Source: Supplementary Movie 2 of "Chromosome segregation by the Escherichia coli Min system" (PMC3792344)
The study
The authors use computer simulations, biochemistry and live-cell microscopy to ask whether the Min proteins, known for their role in placing the division site, have any part in chromosome segregation. They test mutants of the ATPase MinD for binding to DNA and to the membrane, and look at their behaviour in cells.

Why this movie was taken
It is the wild-type MinD movie for comparison with a MinD mutant (R219D) filmed in the same way, and with a movie at lower induction (10 µM IPTG). The cells are ΔminB E. coli (no native MinC, MinD or MinE; such strains also make mini-cells). They carry EYFP-MinC (induced with 0.01% arabinose) and untagged wild-type MinD and MinE (induced with 30 µM IPTG, a high level), grown for four hours at 34°C in LB. The grey signal is taken to be EYFP, showing where MinC, a division inhibitor that binds MinD, is located. Single panel; images every 15 s, played at 3 frames per second; no clock printed. A 5 µm scale bar is printed in the first frame.

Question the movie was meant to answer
Where is EYFP-MinC in these cells, and does its distribution change over time?

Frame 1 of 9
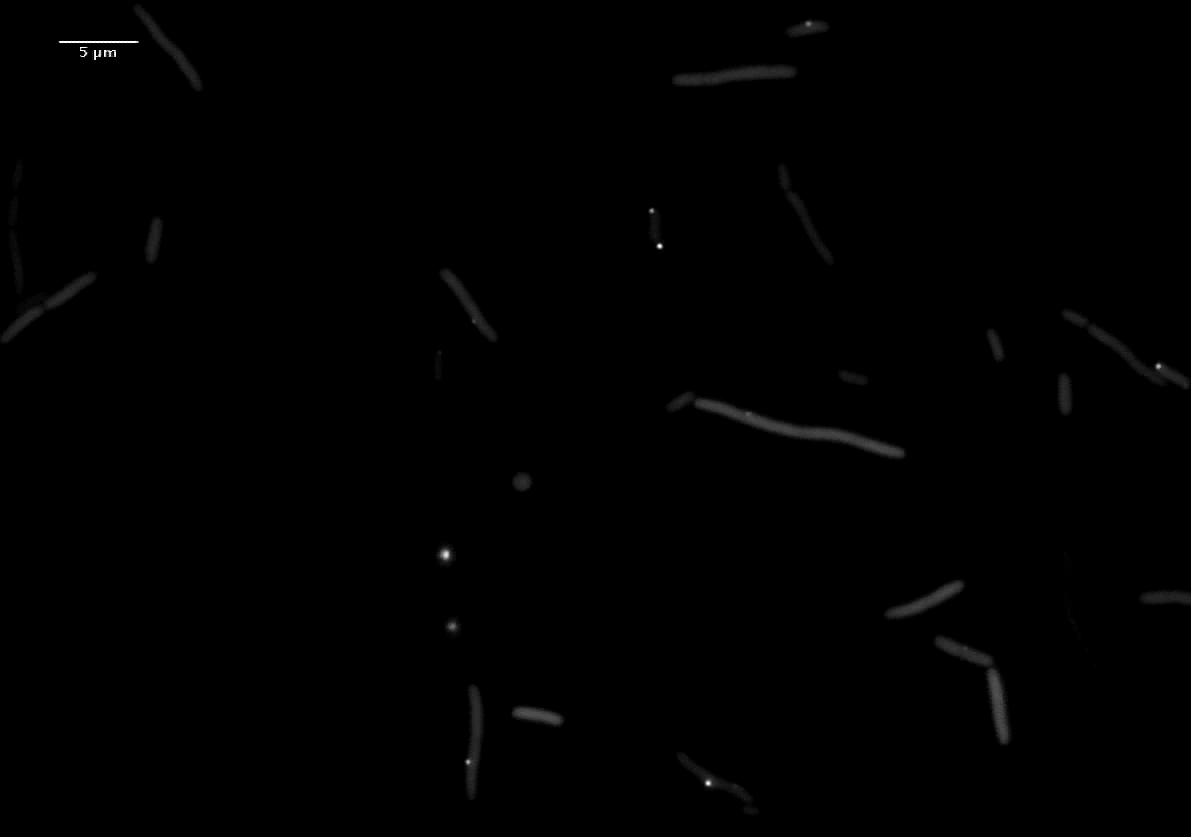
The Min system keeps *E. coli* from dividing at its poles. MinD binds ATP, dimerises and settles on the inner membrane, where it recruits MinC, which blocks FtsZ assembly. MinE then triggers ATP hydrolysis and releases MinD, which recharges in the cytoplasm and rebinds elsewhere. In normal cells this cycle sends MinD and MinC from pole to pole, typically in about a minute or less, so that MinC is on average lowest at midcell. MinC has no membrane-targeting cycle of its own, so EYFP-MinC reports where MinD carries it. The experiment asks whether strongly induced wild-type MinD and MinE still move MinC in this way.

At this moment most cells hold EYFP-MinC at a nearly even level along their length, including the filament of roughly 14 µm, with no clear polar cap. MinC is therefore either largely cytoplasmic or spread over the whole membrane, which this image cannot separate. A few cells carry compact foci, one short dim cell at both ends of its visible body; these may be protein aggregates or small, dense Min zones. Two of the brightest compact bodies lie about 4.6 µm apart with no cell outline around them, so they are either isolated fragments or MinC concentrated in a cell too dim to display. Lengths range from short rods to filaments, so division is uneven, and the small round body is probably a mini-cell. Whether MinC oscillates needs later frames.

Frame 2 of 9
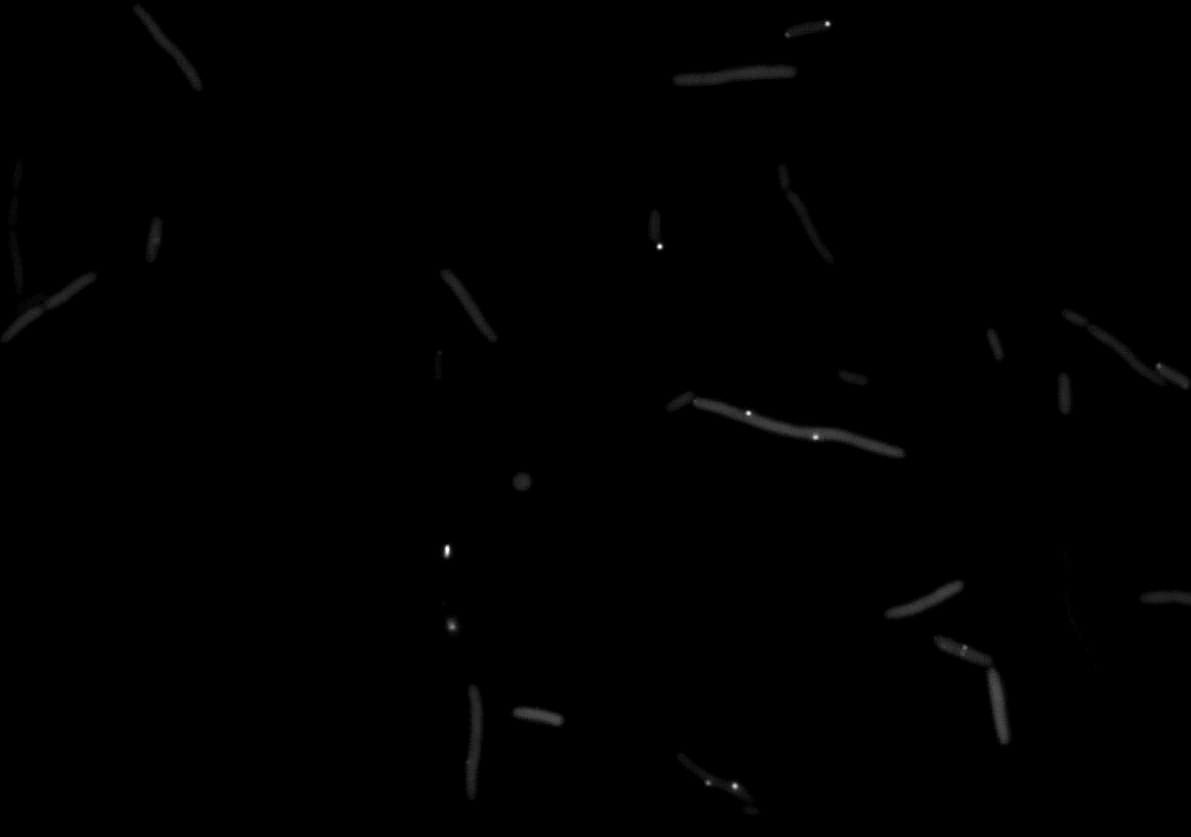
EYFP-MinC is being redistributed within 15 s, but through small foci that appear, fade or shift rather than through a polar zone emptying and refilling. The long filament's weak focus has brightened and a second has appeared about 4.6 µm away. One short dim cell has lost the focus at one end of its visible body and kept the other, while another short cell has lost its central focus and now has foci at its ends, with its body dimmer than before. Foci have also faded in several longer cells. The even signal along most cell bodies barely changes, so most MinC is not visibly moving from pole to pole over this interval.

This turnover weakens my suggestion of static aggregates. The foci may be transient clusters of MinC with membrane-bound MinD that MinE disassembles, though MinD and MinE are unlabelled. Mobile aggregates, or foci passing through the focal plane, could look similar. Two frames cannot show whether any cell repeats the pattern, so regular oscillation remains untested.

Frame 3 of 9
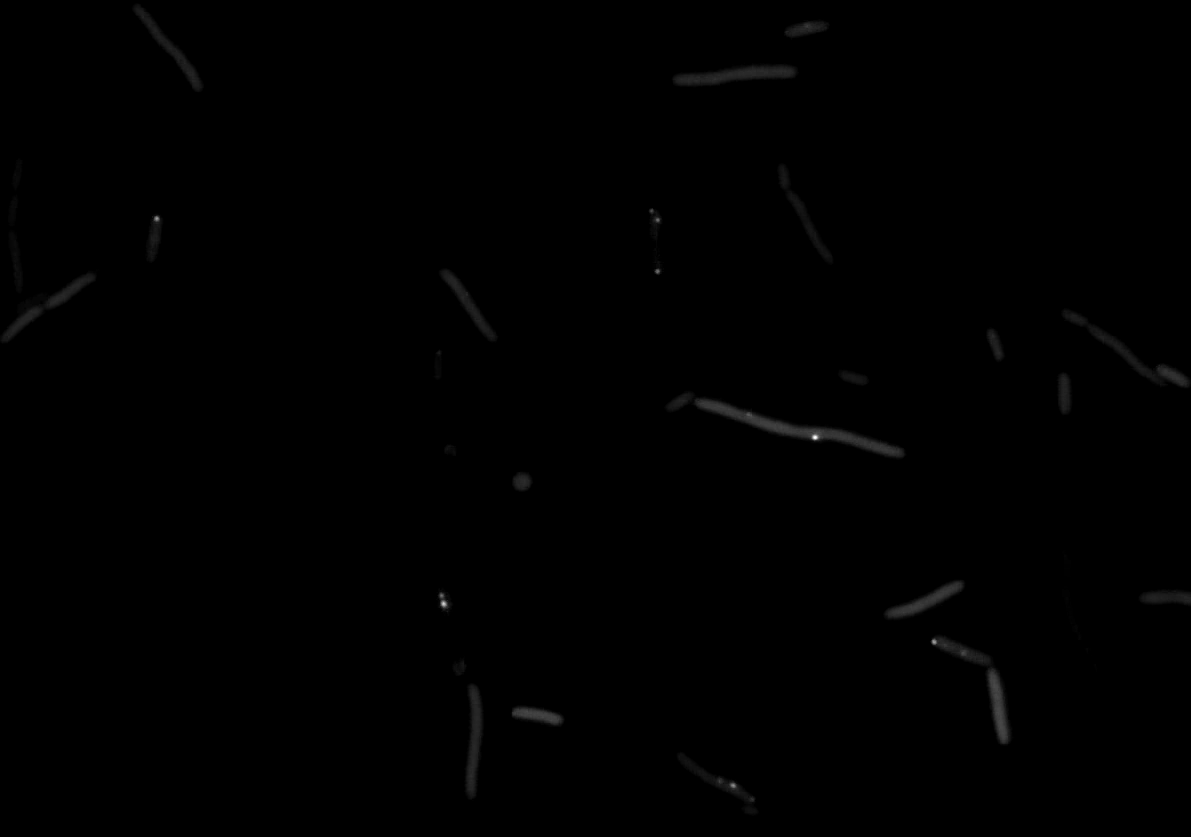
EYFP-MinC foci keep turning over against a nearly unchanged pool. In the long filament one focus has almost vanished where it stood, while its partner, about 4.6 µm away, stays bright in the same place. The two lie near opposite edges of the cell, as membrane-associated clusters might. Fading in place fits local disassembly better than a particle travelling along the filament, although movement out of focus could look similar.

Among short cells, one has lost its polar foci and keeps only a weak central signal, while two others have gained a focus at one pole. In a dim cell the bright focus now lies about 1.6 µm beyond its former site, joined to the body by faint signal. The cell is therefore probably about 4 µm long, and MinC has gone from near its middle to one pole, unless two dim cells lie end to end. Cells are not in step, and most bodies, including the round one, show no depleted half.

The two brightest compact bodies outside the rods have gone. A bright pair now sits between their former places, where a weak spot already lay 15 s ago, with faint cell-wide patches farther out in the same line. MinC is thus probably re-forming zones along a filament too dim to display, rather than riding on drifting debris. MinE-driven release of MinD, and MinC with it, could underlie this, but no cell has yet shown a return.

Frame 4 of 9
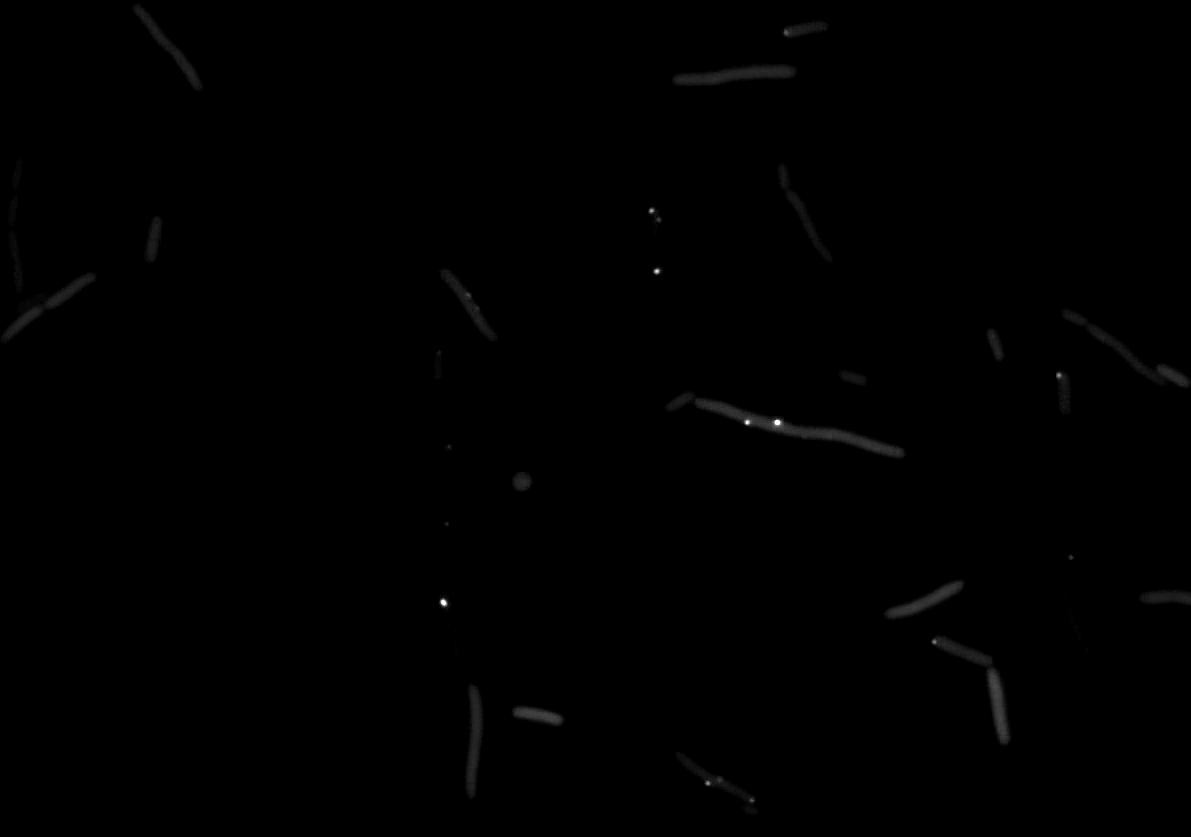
EYFP-MinC foci are still being relocated within 15 s, without forming a polar zone. In the long filament, the bright focus near mid-length has gone and a brighter one sits about 2.5 µm away on the opposite edge. The almost-vanished focus is strong again at nearly the same length along the cell, but now on the other edge. The filament therefore still has two foci, so my preference in frame 3 for fading in place over movement was too strong: mobile clusters fit equally well.

Short cells give better evidence of exchange. One has gained a polar focus while its body appears dimmer, and another has lost its polar focus while its body looks slightly brighter. MinC is thus probably passing between the diffuse pool and clusters, as expected if MinD binds the membrane and MinE releases it, although neither is labelled. A third cell's focus has shifted from its middle to one pole. Cells remain out of step, and regular oscillation is still unproven.

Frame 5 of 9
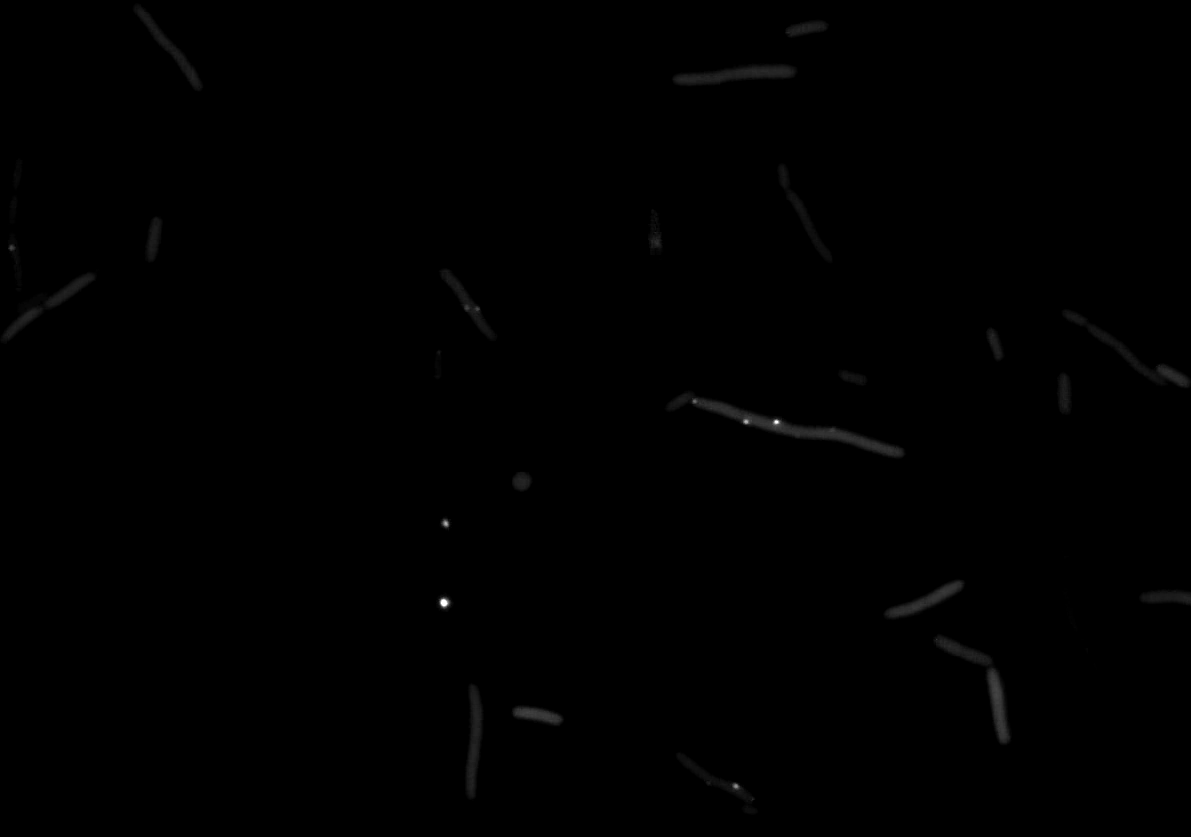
Clusters of EYFP-MinC are dispersing in the short cells while those in the long filament mostly persist. The clearest case is the dim rod of about 4 µm: its bright focus at one pole and the two near the other have all gone within 15 s, and its body now glows diffusely, most strongly near the middle. MinC has probably left compact clusters for a diffuse pool that is starting to gather at midcell.

Three other short rods have lost a polar focus without gaining one at the opposite pole, so MinC probably returned to the diffuse pool in them too. One of these supports it well: its body dimmed by about a third while the focus was present and has now partly refilled, while its total signal only kept falling slowly with bleaching. That makes a mere loss of focus less likely. MinE-driven release of MinD would explain the dispersal.

The filament keeps its two foci in place, somewhat dimmer, and gains weak ones at the pole beside the small cell and farther along its length. Another cell's two staggered foci now sit level on opposite edges near mid-length, perhaps two membrane clusters or a ring seen edge-on. In the possible dim filament, a second focus has brightened about 5 µm from the first, a spacing expected of repeated Min zones. Most bodies stay even.

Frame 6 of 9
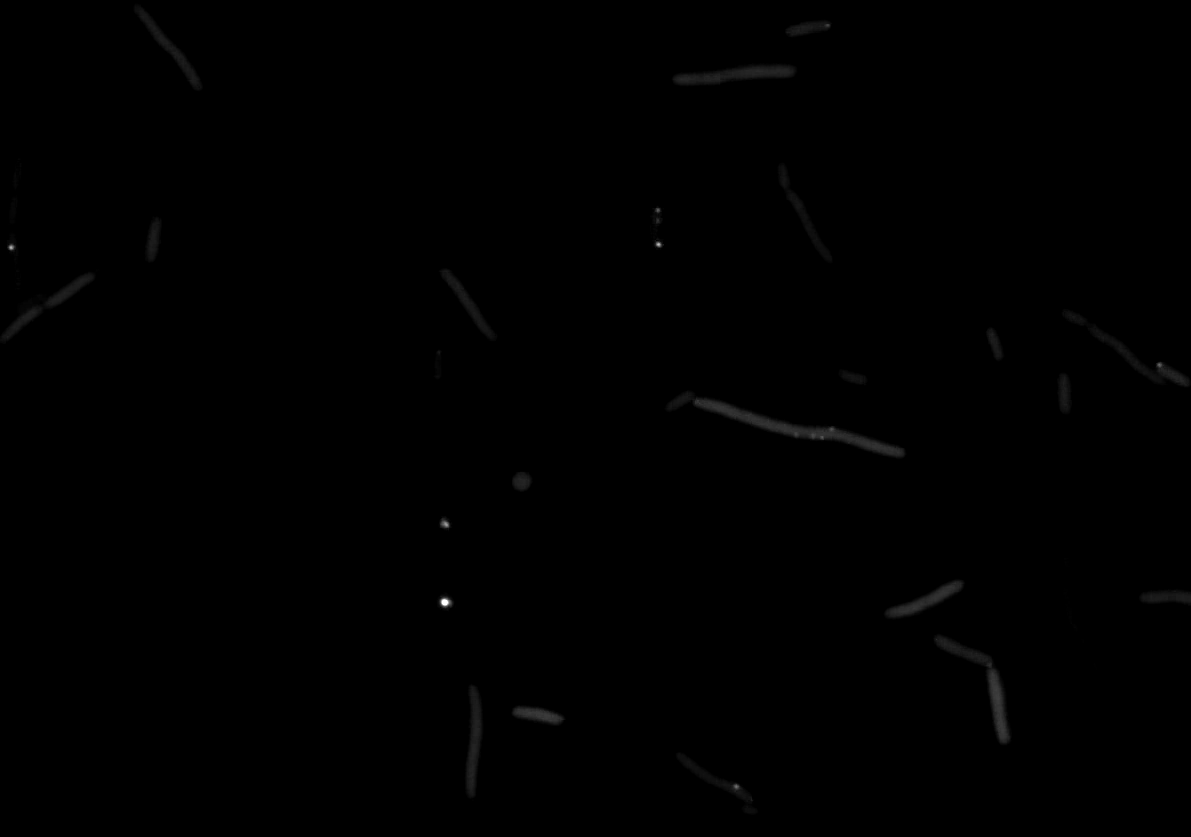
EYFP-MinC is condensing into clusters in some cells while dispersing from them in others. The clearest gain is in the dim rod of about 4 µm. Its body was diffusely labelled 15 s ago and is now almost dark, with a bright focus near mid-length and weaker ones toward one pole. MinC has probably moved from the diffuse pool into clusters, presumably with MinD, although signal below the display's black level is hidden. The bright focus is back where it stood at the start, after a visit to the pole now empty, so this cell has made one return between middle and pole.

A short rod whose focus stood at one pole 30 s ago, and had none 15 s ago, now has one at the opposite pole. That resembles a pole-to-pole swing, but of a weak cluster over an even body rather than a broad zone. Another short rod has regained a focus at the pole it used earlier.

The long filament has lost its two strong foci, and its polar one has almost gone. Four weak foci now lie within about 2.3 µm near and beyond mid-length, one at the site of a weak focus seen before. The large clusters may have dissolved or broken up, and new small ones may have formed nearby; 15 s sampling cannot tell which. The paired foci near another cell's middle have vanished, so a stable division-site ring is unlikely.

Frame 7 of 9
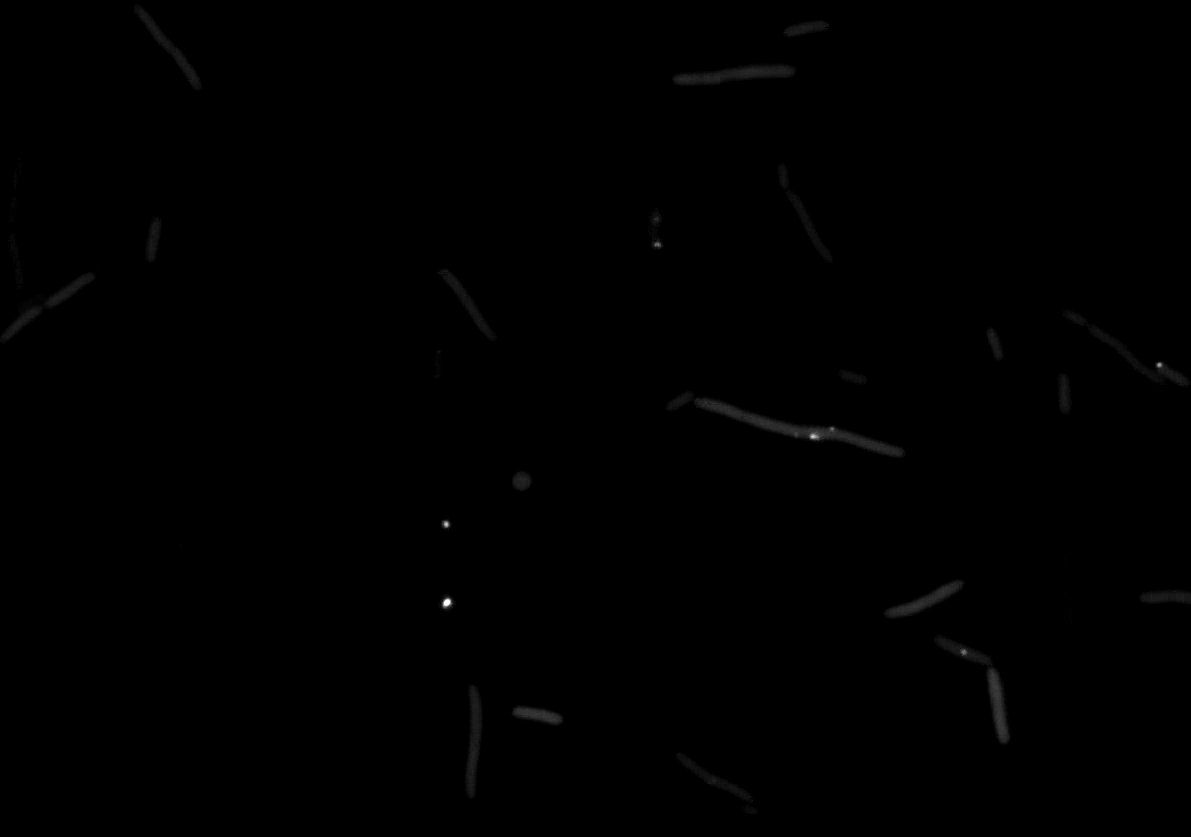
EYFP-MinC is gathering into larger clusters in some cells and dispersing in others, still without a shared rhythm. In the long filament, the two middle foci of the earlier four have given way to one much brighter focus at the same site, while the weaker ones on either side stay in place. Neighbouring clusters may have merged, or one may have grown by recruiting MinC from the cytoplasm with MinD; 15 s sampling cannot separate these.

A short rod that was evenly labelled now has a focus near mid-length, with a body only slightly dimmer than bleaching would leave it. The better sign of exchange is a thin, faint cell that has lost its bright focus while its body brightened despite bleaching, so MinC has probably gone back to the diffuse pool. One short rod has lost its polar focus and another thin cell its off-centre focus, with none appearing elsewhere, so dispersal fits better than transfer to another site. MinE-driven release could explain these losses.

Another rod keeps its polar focus. The dim 4 µm rod keeps its bright focus near mid-length while the one at its near pole fades, and the possible dim filament keeps two foci about 5 µm apart. Some clusters thus outlast 15 s.

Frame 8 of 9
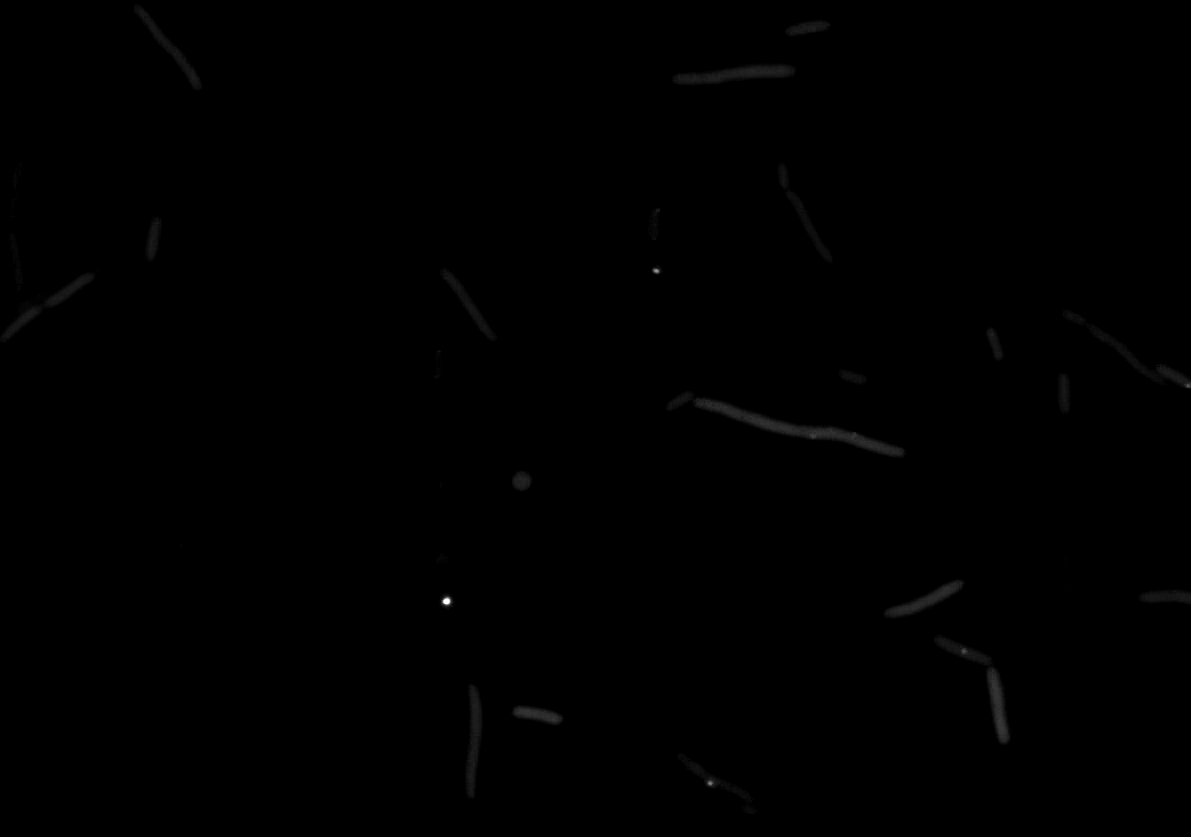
Large EYFP-MinC clusters are dispersing in some cells while new ones condense in others. In the long filament, the bright focus has shrunk within 15 s to a weak spot at the same site and its neighbours have gone, apart from a weak focus farther along. Fading in place fits release into the cytoplasm, probably through MinE acting on MinD. The opposite occurs in a thin cell, where a strong focus has appeared near mid-length and the body has dimmed by about a quarter beyond bleaching, so the cluster probably drew on the diffuse pool.

The dim 4 µm rod gives the best evidence of repeated relocation. Its bright focus has gone from mid-length to one pole, about 1.6 µm away, the same step it made 75 s ago. A second rod has lost its polar focus and gained one about 2.3 µm away, toward the opposite end, but its far pole is out of view and this is a single step. MinD and MinE therefore probably still cycle MinC between preferred sites in some cells, though two steps do not fix a period.

In the possible dim filament, one of the two foci has vanished, and a weak patch has appeared roughly midway between its site and the focus that remains. Loss of a zone with a new one between old sites is how Min stripes alternate in filaments, but the cell's outline is not visible.

